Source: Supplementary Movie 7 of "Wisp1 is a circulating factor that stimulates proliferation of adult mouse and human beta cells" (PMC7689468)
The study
The authors compare blood factors in pre-weaning and adult mice and test whether one of them, Wisp1, affects beta cell proliferation. In one approach, islets from adult mice are transplanted into the anterior chamber of the eye of young mice with or without the Wisp1 gene.

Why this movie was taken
It is a control on the blood supply of the grafts. Islets from a 20-week-old mouse were placed in the eye of a postnatal day 16 Wisp1+/+ (wild-type) recipient and imaged live, under anaesthesia, by confocal microscopy (25x water objective). Green is CFDA, a cell-tracer dye loaded into the islets before transplantation (the supplement calls this channel insulin, but it is not an insulin stain). Red is rhodamine-dextran, marking blood vessels. Single panel; scale bar 100 µm. The movie is described as 7-10 consecutive frames; the methods mention z sections every 300 nm, so it is unclear whether frames are steps in depth or in time. No clock is printed, and the imaging day is not clearly stated.

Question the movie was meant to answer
Are there dextran-labelled vessels in and around the islet graft in a wild-type young recipient, and how are they arranged, for comparison with grafts in Wisp1-/- recipients?

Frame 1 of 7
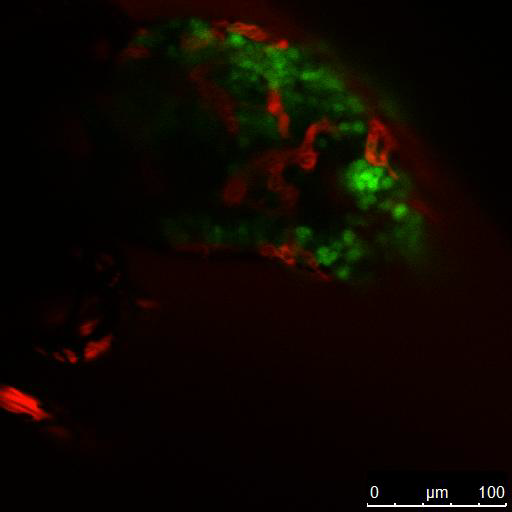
An adult mouse islet sits in the anterior chamber of a young wild-type eye, where it must live on the recipient's blood. An islet is a compact cluster of mostly beta cells, normally threaded by dense, fenestrated capillaries that carry glucose in and insulin out. Isolation cuts that supply. In other eye-graft studies, vessels from the iris grow in over days to weeks and join surviving donor endothelium. Rhodamine-dextran in the plasma marks vessels connected to the circulation, so the experiment asks whether this graft has them and how they are arranged, for comparison with Wisp1-/- hosts.

Here the graft is already vascularised. Dextran fills vessels along its margins and others inside it: a winding vessel about 10 µm wide runs through the interior, and a tight loop lies against brightly labelled cells near the edge. These cells carry CFDA from before transplantation, so they are donor cells that kept the tracer, though not necessarily beta cells. The weakly labelled interior need not be dead; the dye probably penetrated poorly, or light is lost with depth. Intensely filled vessels away from the graft are probably the iris supply. One frame cannot show flow, or whether host or donor endothelium lines these vessels.

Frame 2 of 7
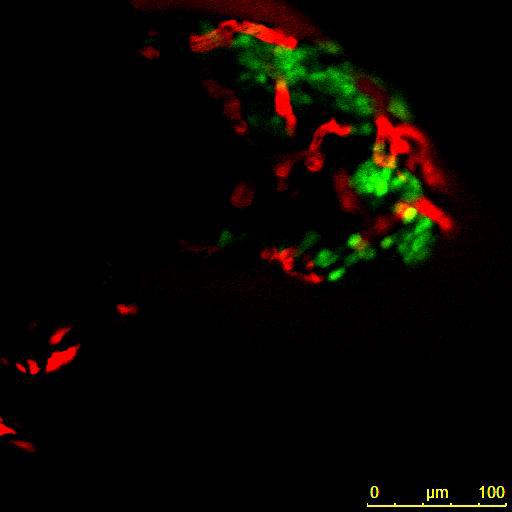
Another part of the graft's vessel bed comes into focus, most likely a different optical plane of the same network rather than new growth. The loop beside the bright donor cells now appears to join a broader vessel arching along the islet's outer margin, where only diffuse dextran signal lay before. Another dextran-filled segment lies just below it, and a fainter one runs on the inner side of the cell cluster. Meanwhile the winding interior vessel breaks into short pieces, as expected where a tortuous capillary leaves the section. The donor cells keep nearly the same arrangement, displaced only a few micrometres, which argues against remodelling over days; the vessels outside the graft shift about 25 µm, so the living eye has probably also moved.

Dextran thus reaches both margin and interior, placing many donor cells within a cell or two of plasma. The stronger signal and lost background, also affecting the vessels outside the graft, suggest changed contrast, so they do not show increased perfusion or reduced leak. CFDA and dextran overlap at the loop, as in the first frame, and at one rounded cell. The outside vessels carry almost no CFDA-channel signal, so spillover of rhodamine does not explain this. A vessel probably lies above or below labelled cells; dextran uptake is possible but unproven.

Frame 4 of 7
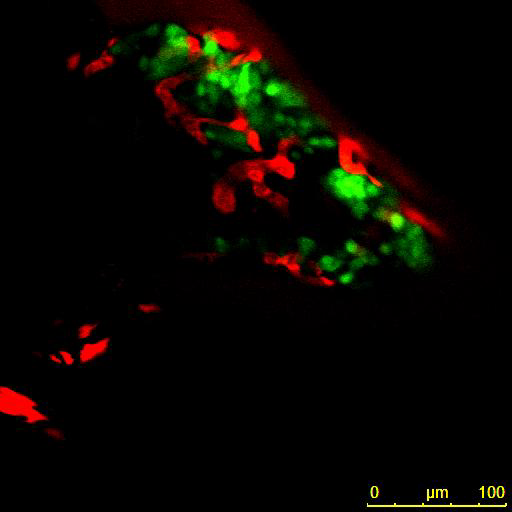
The donor islet shows a branched vessel network rather than isolated capillaries. The interior pieces seen earlier now join into a branching, looping cluster, and another dextran-filled branch, only faint before, runs inward among CFDA-labelled cells near the upper margin. Such branching would shorten the path for oxygen, glucose and insulin, although flow itself is still not shown.

This is probably a new plane combined with movement of the living eye, not angiogenesis. The upper graft shifts by almost 30 µm and its outer edge straightens, the bright donor cluster shifts about half as far, the lower donor cells and their adjoining vessels barely change, and the outside vessels shift 15-25 µm the opposite way. A displacement that grades steadily across graft and iris alike is what a moving eye would give during a line-by-line scan. A 0.3 µm depth step through still tissue would not do this, and growing vessels would not carry their neighbouring cells with them.

The loop beside the bright donor cells now appears as a ring with a thin tail, almost free of CFDA signal, which favours vessel-cell overlap there over dextran uptake. Diffuse dextran signal along the outer edge could be out-of-focus vessel or extravascular tracer, so it does not establish leakage.

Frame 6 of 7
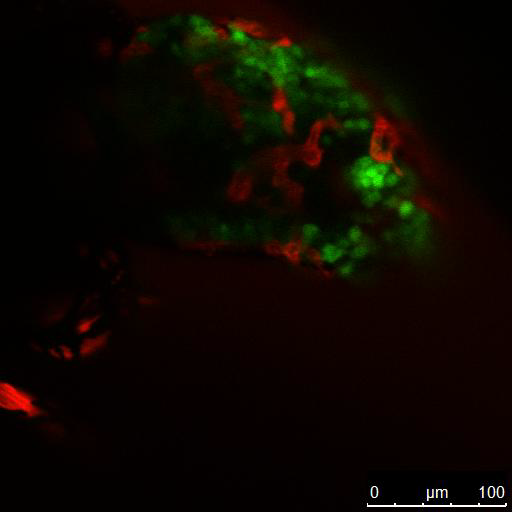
The donor islet returns almost exactly to the view of the first frame, with the same vessel network. The branching interior vessels, marginal loop and lower vessel all persist, and vessels and cells lie within about 5 µm of where they began. Relative to the preceding view, the upper graft has moved back by about 30 µm while the lower donor cells shift by less than 10 µm, and the outer edge bulges again. Such a reversal is not growth; the living eye may have moved back, possibly with breathing, or the images may not be in the order they were taken.

Lower contrast, also back to that of the first frame, makes vessels and background unsuitable for comparing perfusion or leak, but it reveals structure. The bright cluster resolves into rounded donor cells about 8-10 µm across, and weak CFDA is visible again along the lower margin, so some apparently empty tissue contains labelled donor cells. Most vessels are brightest along their centres; the winding vessel's rounded bend has a slightly dimmer middle, perhaps because blood cells exclude dextran or because a curved tube is seen end-on. The large outside vessel is streaked, as moving blood cells can produce. This hints at flow there, but does not prove it in the graft.

The loop's lower flank again carries mixed signal, as in the first frame. Overlap that vanishes and returns with the view fits labelled cells above or below the vessel.

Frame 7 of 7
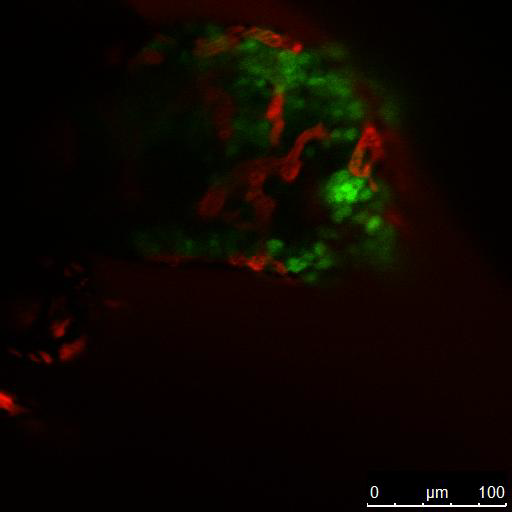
The donor islet keeps its vessel network to the last frame, with no sign of growth or pruning. The graft is displaced unevenly instead: its lower cells and adjoining vessels shift about 25 µm, the marginal loop about 17 µm, while vessels at the upper margin move less than 10 µm, partly the opposite way. The lower tissue is therefore not a fixed anchor, as its earlier stillness might have implied; eye movement during the line-by-line scan explains this shear better than tissue remodelling.

Most of the interior branch still looks evenly filled, but the rounded bend of the winding vessel keeps a dimmer middle, the loop is mottled and an upper marginal vessel streaked, as passing blood cells could cause; none of these shows flow by itself. Mixed CFDA and dextran signal persists on the loop's flank and in upper marginal vessels, where it was already present in the first frame. Overlapping donor cells are the simplest cause; CFDA-retaining donor endothelium is possible.

The wild-type host thus supports vessels both around and inside this graft; flow, vessel origin and any Wisp1 effect remain untested here.

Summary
An adult donor islet in a young wild-type eye must obtain oxygen, and exchange glucose and insulin, through vessels connected to the recipient's circulation. Rhodamine-dextran marks plasma in those vessels; CFDA marks donor cells that retain the tracer. No clock is printed, so events can be placed only by frame number; frames 3 and 5 repeat frames 2 and 4 exactly, leaving five different views. The graft is already vascularised in frame 1, with vessels along both margins, a loop beside bright donor cells and a branching interior network. Frame 2 brings a broad outer arch into focus and fragments the interior branch; frame 4 shows the branches joined, but frame 1 already contained them, dimmer. Frame 6 restores frame 1's view to within about 5 µm. This return argues against growth or a simple one-way depth series; tissue motion with changes in focal plane, or views not shown in the order they were taken, fits better. In frame 7 the same network is displaced and sheared by up to about 25 µm. Nothing shown indicates sprouting, pruning or cell division.

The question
Yes, dextran-labelled vessels lie in and around this wild-type graft. They form segments along the upper and lower margins, a loop at the outer edge and winding, branching vessels inside, several bordering CFDA-labelled donor cells. Frames 1, 4, 6 and 7 show the interior network best; frame 2 best shows the outer arch. The movie therefore answers clearly that vessels are present, but only partly how they are arranged, because connections between the graft and the presumed iris vessels are not traced and depth is uncertain. It does not measure flow or vessel density. A Wisp1-/- recipient in the same study (Movie 9) also shows vessels in and around its grafts, but one movie each, with contrast changing between frames, cannot rank them.

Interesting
Donor cells retain CFDA mainly near the margins, while the vascular interior is dim (frames 1, 6 and 7). Poor dye loading is most likely; light loss, dye dilution by division or core cell loss are possible. The grafts in Movie 9 also have brighter rims, whereas the wild-type graft in Movie 8 is labelled more evenly, so the pattern varies between grafts. Insulin, nuclear, Ki67 and cell-death staining of the same graft would separate the causes. Confidence in the pattern is moderate, in its cause low.

CFDA and dextran signals overlap at the loop (frames 1, 2, 6 and 7, but hardly in frame 4) and upper marginal vessels (clearest in frames 1, 6 and 7). Vessels outside the graft lack this mixture, so rhodamine spillover is not the cause. Neighbouring donor cells probably overlap in depth, but surviving donor endothelium, which other eye grafts are known to contain (PMC8104082), could contribute to the vessels. Confidence is low; genetically labelled donor endothelium and a registered z-stack would test it.

Interior vessels vary in calibre, from about 7 µm to one blunt segment roughly 15 µm wide (frames 1, 4, 6 and 7), whose rim is brighter than its centre in frame 4. It could be a dilated, immature vessel or a capillary cut obliquely. Confidence is low; three-dimensional reconstruction, pericyte staining and red-cell tracking would distinguish these and show whether it carries flow.

